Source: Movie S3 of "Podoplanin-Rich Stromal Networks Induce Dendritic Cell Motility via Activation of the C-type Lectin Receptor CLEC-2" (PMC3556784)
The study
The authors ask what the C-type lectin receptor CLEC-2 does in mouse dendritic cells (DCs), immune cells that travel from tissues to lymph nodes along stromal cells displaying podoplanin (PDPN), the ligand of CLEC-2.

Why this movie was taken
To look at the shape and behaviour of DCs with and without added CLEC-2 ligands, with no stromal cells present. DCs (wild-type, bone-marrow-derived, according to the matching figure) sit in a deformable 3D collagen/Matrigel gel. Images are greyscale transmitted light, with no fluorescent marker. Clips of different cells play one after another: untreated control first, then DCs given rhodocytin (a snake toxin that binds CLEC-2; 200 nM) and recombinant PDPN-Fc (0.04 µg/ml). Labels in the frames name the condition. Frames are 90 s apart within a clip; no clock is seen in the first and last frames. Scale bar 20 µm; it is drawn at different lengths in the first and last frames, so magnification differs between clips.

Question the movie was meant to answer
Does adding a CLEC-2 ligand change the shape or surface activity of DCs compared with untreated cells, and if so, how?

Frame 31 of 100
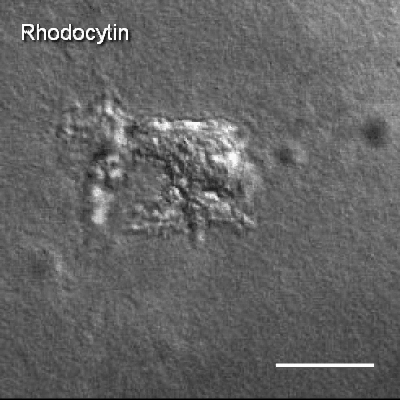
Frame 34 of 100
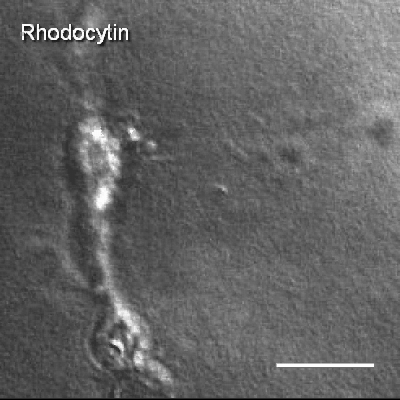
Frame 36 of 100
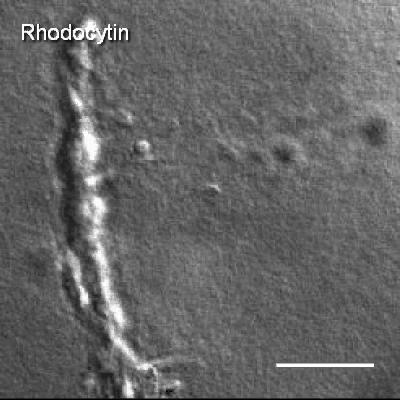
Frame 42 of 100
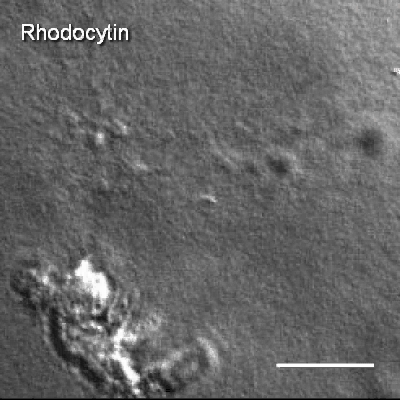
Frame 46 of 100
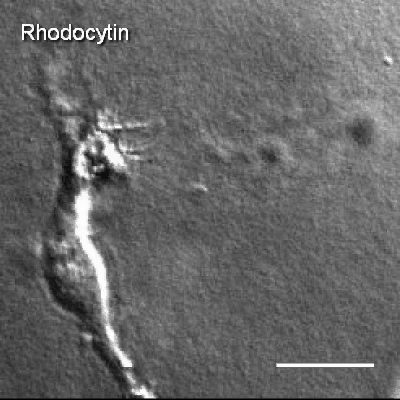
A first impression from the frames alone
The cell returns to its starting site and rebuilds the same T-shaped layout, as if the gel held a fixed track. In frames 31-32 the cell has a long-axis part on one side and a sheet or curved arm reaching sideways. It leaves for the lower field (frames 37-43), then comes back. By frames 48-54 it has a body on the same axis and a new arm pointing the same way. Using a small gel speck and a dark spot as landmarks, the body returns to within a few micrometres of its frame 32 place. The side arm runs over the ground held in frame 31 and along the row of specks beyond it, ending close to the dark spot. The first side spikes (frame 46) already point that way before the arm forms. The notes discuss path reuse for the upper axis but not this return after about 25 min. Inference: a tunnel or adhesive trail in the gel acts as an external memory of earlier shape. A polarity memory inside the cell, or fixed gel weak points, would look similar.

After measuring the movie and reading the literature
Immune cell returns and re-extends an arm once
In the one toxin-treated dendritic cell filmed, the cell body moved about 26 to 35 micrometres away for roughly ten minutes, came back to within about 2 micrometres of its earlier spot and pushed a new arm first over ground that an earlier arm had held; why it did so is untested.

Dendritic cells in a soft collagen/Matrigel gel push out arms when CLEC-2 is engaged. Did one rhodocytin-treated cell really return and rebuild a former shape, and did the gel guide it? The return is real; the guidance is untested. The gel was never filmed before the cell, and neither collagen, membrane nor protease inhibition was examined.

The count is one return in one cell. The field drifts by up to about 6 um, so I registered frames 31-56 to fixed texture. The body is at (160,97) px in frame 32, about 35 um away in frame 42 and at (161,96) in frame 48, within 1-2 um of its old place. The absence was shorter than first described: the body was still within 5 um at frame 39 and was near again by frame 47, so the large excursion lasted about 9 min. The side arm was gone for longer, frames 34-45. The new arm in frames 49-50 lies 97-100% on earlier ground, matched by only 1-3% of rotated copies. As it lengthens onto new ground, 7-12% of rotations match it. The angle is 5-20 degrees higher and the form differs: a sheet, then a hook, became a straight rod about 20 um longer.

Vacated ground has more texture than untouched gel, SD 8.6-11.6 against a maximum of 6.7, and particles remain where the arm withdrew. That would suit a deposit or disturbed gel. Several results do not help. Untouched gel is just as stable over time (0.81), one stretch of old ground barely exceeds control, the specks predate the new arm, and that arm left no detected change on its new ground, though specks weaken that test. No tunnel is visible. A weak line already in the gel, chance in a shuttling cell, or a retained thread remain open.

Neither other clip in this movie shows a return. The PDPN-Fc cell regrew an arm in the same direction, but rotations usually did as well in 14-36% of cases. An untreated cell also kept a protrusion direction for minutes. Four stromal co-culture movies cannot test it.

Figure 5A appears to use this cell from about frame 47, labelled 0 min, so the first visit is not shown. The passages read in the paper and supplement do not discuss return. The nearest opened paper shows footprint-guided return of MDCK cells on printed patterns; matrix holes around immature dendritic cells are also known. What is left as new is a single 3D example that includes a side arm.

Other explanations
1. Gel weak line or fibre present before the clip, about 25%. For: specks precede the new arm, which runs along them. Against: no fibre visible in DIC; collagen not imaged.
2. Chance in a cell that shuttles along one axis and puts out few arms, about 20%. For: one event; body near the old spot at f34, f39 and f47 as well; rotations equal the longer arm 7-12% of the time, and the null includes directions already filled by the axis; clips and finding were selected. Against: 1-3% for f49-50.
3. Retained thin or out-of-focus process along which the body pulled back, about 10%. For: cell spans the axis to f39. Against: no thread seen in f40-43; does not explain the arm.
4. Internal polarity memory, about 5% (known for pseudopods, PMC7465517). Against: an internal axis does not fix a place in the gel.
Registration artefact: excluded for practical purposes, landmarks agree. A second cell entering from below the frame cannot be fully excluded (under 5%).

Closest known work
Nearest: PMC8257581 (opened). Cells on printed lines leave long-lived footprints, shuttle over visited ground and overshoot its edge. Same: return and overshoot. Differs: MDCK cells in 1D/2D, whole-cell paths, with a conditioned-substrate test that is missing here. Left as new: one DC in 3D gel, and a side arm as well as the body.
PMC5936769 (opened): immature human DCs form holes in Matrigel and use a protease-dependent mode in dense gels. Same: possible track maker. Differs: no reuse, no CLEC-2.
PMC7465517 (opened): pseudopods recur near earlier ones. Differs: memory inside the cell.
PMC13365295 (opened): repeated retractions remodel a model gel and raise polarity. Differs: simulation.
PMC7265309 (seen in search listing only): DC protrusion retraction, not path reuse.
PMC3556784: source, opened.

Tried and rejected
Unregistered positions (drift about 6 um). Specks as residue of the first arm within the clip (already there at f32-33). New mark left by the second arm (none found; weak test). Split-half stability as evidence of a trail (control gel gives the same). Thickest point as body in every frame (fails for sheet, arm, frame edge). PDPN-Fc regrowth as replication: arm angle -4 to -16 deg after retraction against -3 to -12 before, yet rotations do as well in most frames; f67 mask joined a speck and is discarded; registration after f85 too weak. Control cell: longest protrusion is mostly left in f8-17, right in f19-28, up in f29-30, so direction also persists for some minutes without ligand; protrusions too short for a fair contrast.

